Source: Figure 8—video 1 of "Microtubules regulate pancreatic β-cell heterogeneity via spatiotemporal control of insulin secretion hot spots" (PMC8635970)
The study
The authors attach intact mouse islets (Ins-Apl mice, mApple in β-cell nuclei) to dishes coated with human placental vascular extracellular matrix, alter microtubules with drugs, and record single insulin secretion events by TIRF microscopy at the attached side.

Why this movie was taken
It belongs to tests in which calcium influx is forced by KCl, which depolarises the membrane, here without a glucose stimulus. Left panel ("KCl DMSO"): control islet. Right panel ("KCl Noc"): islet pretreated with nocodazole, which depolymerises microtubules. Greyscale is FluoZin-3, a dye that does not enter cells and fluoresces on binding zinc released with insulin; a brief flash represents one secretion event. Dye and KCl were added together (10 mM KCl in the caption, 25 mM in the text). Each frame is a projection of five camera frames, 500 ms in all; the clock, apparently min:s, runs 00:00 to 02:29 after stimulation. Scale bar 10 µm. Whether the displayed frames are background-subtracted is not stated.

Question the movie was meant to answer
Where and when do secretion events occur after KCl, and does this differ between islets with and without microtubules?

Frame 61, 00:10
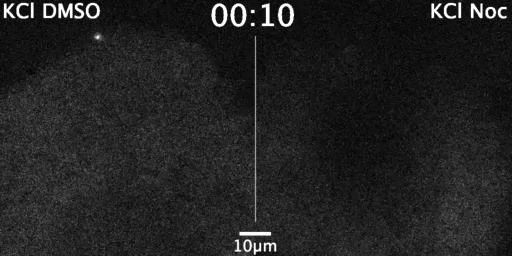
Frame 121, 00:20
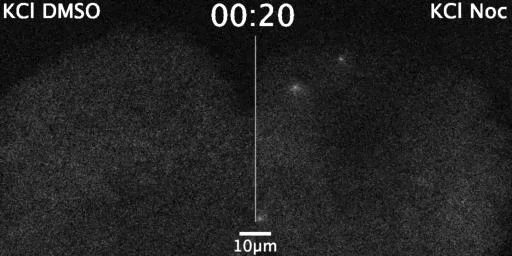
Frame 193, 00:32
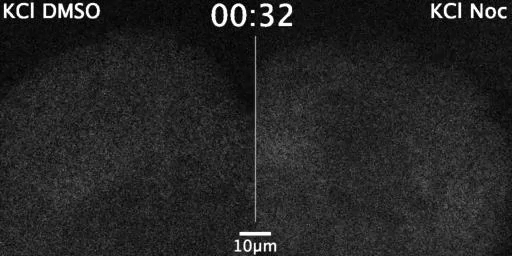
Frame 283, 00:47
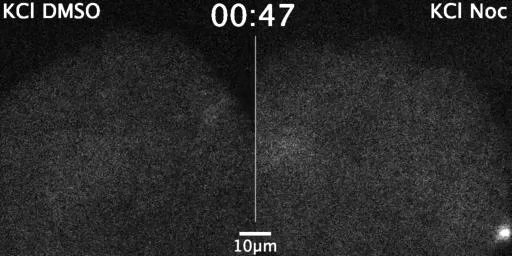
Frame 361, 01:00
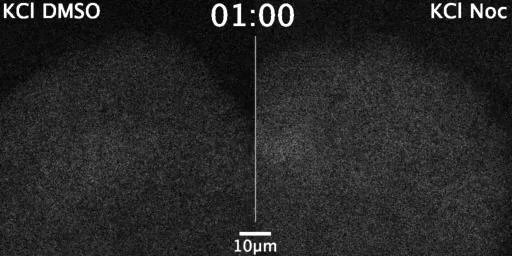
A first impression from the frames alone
Release sites keep their positions for one to two minutes without microtubules. Seen: one upper site fires about seven times within 3 µm from 00:04 to 00:23. By my contact-sheet estimate, the second upper site at 00:20 and 00:25 is used again at 01:16, within about 1 µm of the 00:25 flash. The far-side margin signal at 00:08 lies about 1 µm from the one at 01:46, a place that also releases at 02:16 and 02:23. Inference: something other than intact microtubules holds these sites, such as cortical ELKS/liprin scaffolds, calcium-channel clusters, adhesion sites, or a cleft that only lets dye see release there. Drug-resistant microtubules are also possible.

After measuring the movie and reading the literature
Few insulin release sites reused without microtubules; already published
In one islet treated to dissolve its microtubules, 3 of 6 clusters of insulin-release flashes lasted a minute or more, but only one site is clearly beyond chance, and the source paper already reports such "hot spots" with and without microtubules.

Beta cells release insulin at preferred patches of membrane. The first reader suggested that after nocodazole some patches in this KCl-stimulated islet keep their place for one to two minutes, held by something other than microtubules.

Two limits come first. The movie has no cell outlines, so placement cannot be randomised within each cell; and no microtubule or scaffold stain, so the cause cannot be tested. I could only jitter events locally.

The flashes described are there. One upper site fires seven times in 19 s within 2.6 µm. At the second, the 77 s flash lies 1.0 µm from the 25.5 s flash but 3.6 µm from the 20 s one; an unlisted 97.5 s flash is 0.37 µm away. The far-margin site fires eight times over 139 s, rms 0.84 µm. Overall 3 of 6 clusters span a minute or more, and 5 of 9 late flashes reuse an older spot. Whole-panel reuse exceeds jitter, including jitter along the margin. But removing the far-margin site leaves nothing significant at the stricter threshold (p=0.30-0.50) and a borderline result at the looser one; removing the second site too leaves no such pair. So one site is secure, one suggestive.

Reuse at a minute or more also beats jitter in 2 of 3 other nocodazole panels and 2 of 3 other DMSO panels; low-glucose panels show no clusters. The DMSO half of this movie does not beat jitter at that delay, but it drifted over 3 µm, and one islet per arm supports no comparison.

The best account is ordinary secretion hot spots. That an intact microtubule array is not required is reasonable, since the source's tubulin stain after the drug is nearly empty (another islet). That scaffolds or adhesions hold these sites is inference from liprin-alpha1 and LL5beta work. The far-margin flashes are dim and irregular, so a cleft remains a serious rival exactly where the statistics are strongest.

It is not new. The source paper defines hot spots, tests them against simulation, shows one nocodazole cell firing at a site from 53 to 392 s, times all clusters, finds KCl clusters equally common with and without microtubules, plots within-cluster waits beyond a minute, and discusses ELKS and calcium channels. What remains is whether long reuse under KCl alone needs granule resupply or is slow emptying of docked granules. This movie cannot decide.

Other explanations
1. Cleft or narrow accessible rim. For: most flashes hug the margin; site C, which carries most of the statistic, is dim and irregular. Against: whole-panel excess survives jitter along the margin; sites A and B are mostly compact; no consistent flash axis at C (14-90 degrees). About 20% overall, 40-50% for site C.
2. Residual microtubules. For: not stained here; a few blobs remain in a check. Against: that stain is otherwise empty. About 5%.
3. Chance inside small cell footprints. For: no outlines; without site C the stricter set is not significant (p=0.30-0.50); a 3 µm mask-limited null gives p=0.10 at >=30 s. Against: site C itself, 8 flashes. About 10% overall; quite possible for the single pairs at site B.
4. Imaging artefact. Rejected for the main events: duplicate frames collapsed, flashes are brief and shift by up to 1 µm. Frame subtraction explains the dark ghost at 01:01. Under 2%.
5. One flickering granule or leak. Not excluded for closely timed flashes; less economical for 50-100 s gaps.

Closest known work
Nearest: PMC8635970 (opened, source). Same islets, drug and stimulus; hot spots defined, counted and timed. Left as new: only positions of individual sites in this movie, which is detail.
PMC12393827 (opened, passages): mouse beta cells; high K+ and calcium uncaging keep fusion at the matrix face; liprin-alpha1 knockdown disrupts it. No nocodazole result in the passages read.
PMC8918791 (opened, part): LL5beta/KANK1/ELKS/RIM clusters near adhesions in INS-1E; no "nocodazole" match.
PMC10250740 (opened, passages): review of hot spots as secreting adhesions; cites microtubule depolymerisation promoting clustered secretion.
Yuan 2015b (not found, not opened): the source says KCl-stimulated INS-1 cells had a lower frequency of events within a cluster without microtubules.
PMC12803835 (abstract only): KANK1 positions liprin-alpha1 and fusion.

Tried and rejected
Global-noise detector (over 600 peaks) replaced. A clock-text cluster (52 events, 509 s) in the glucose movies removed by cropping. Zero Noc drift in a check was locked to the scale bar; redone. A nocodazole-over-DMSO difference in this movie (7 vs 0-1 pairs at >=60 s; 5 of 9 vs 3 of 32 late flashes reusing an old spot) is not claimed: one islet per arm, DMSO islet drifted 3-3.7 µm. A shared flash axis proving a cleft was not found. Leave-one-site-out weakened the general claim and narrowed it to site C. The 61 s giant flash was excluded.

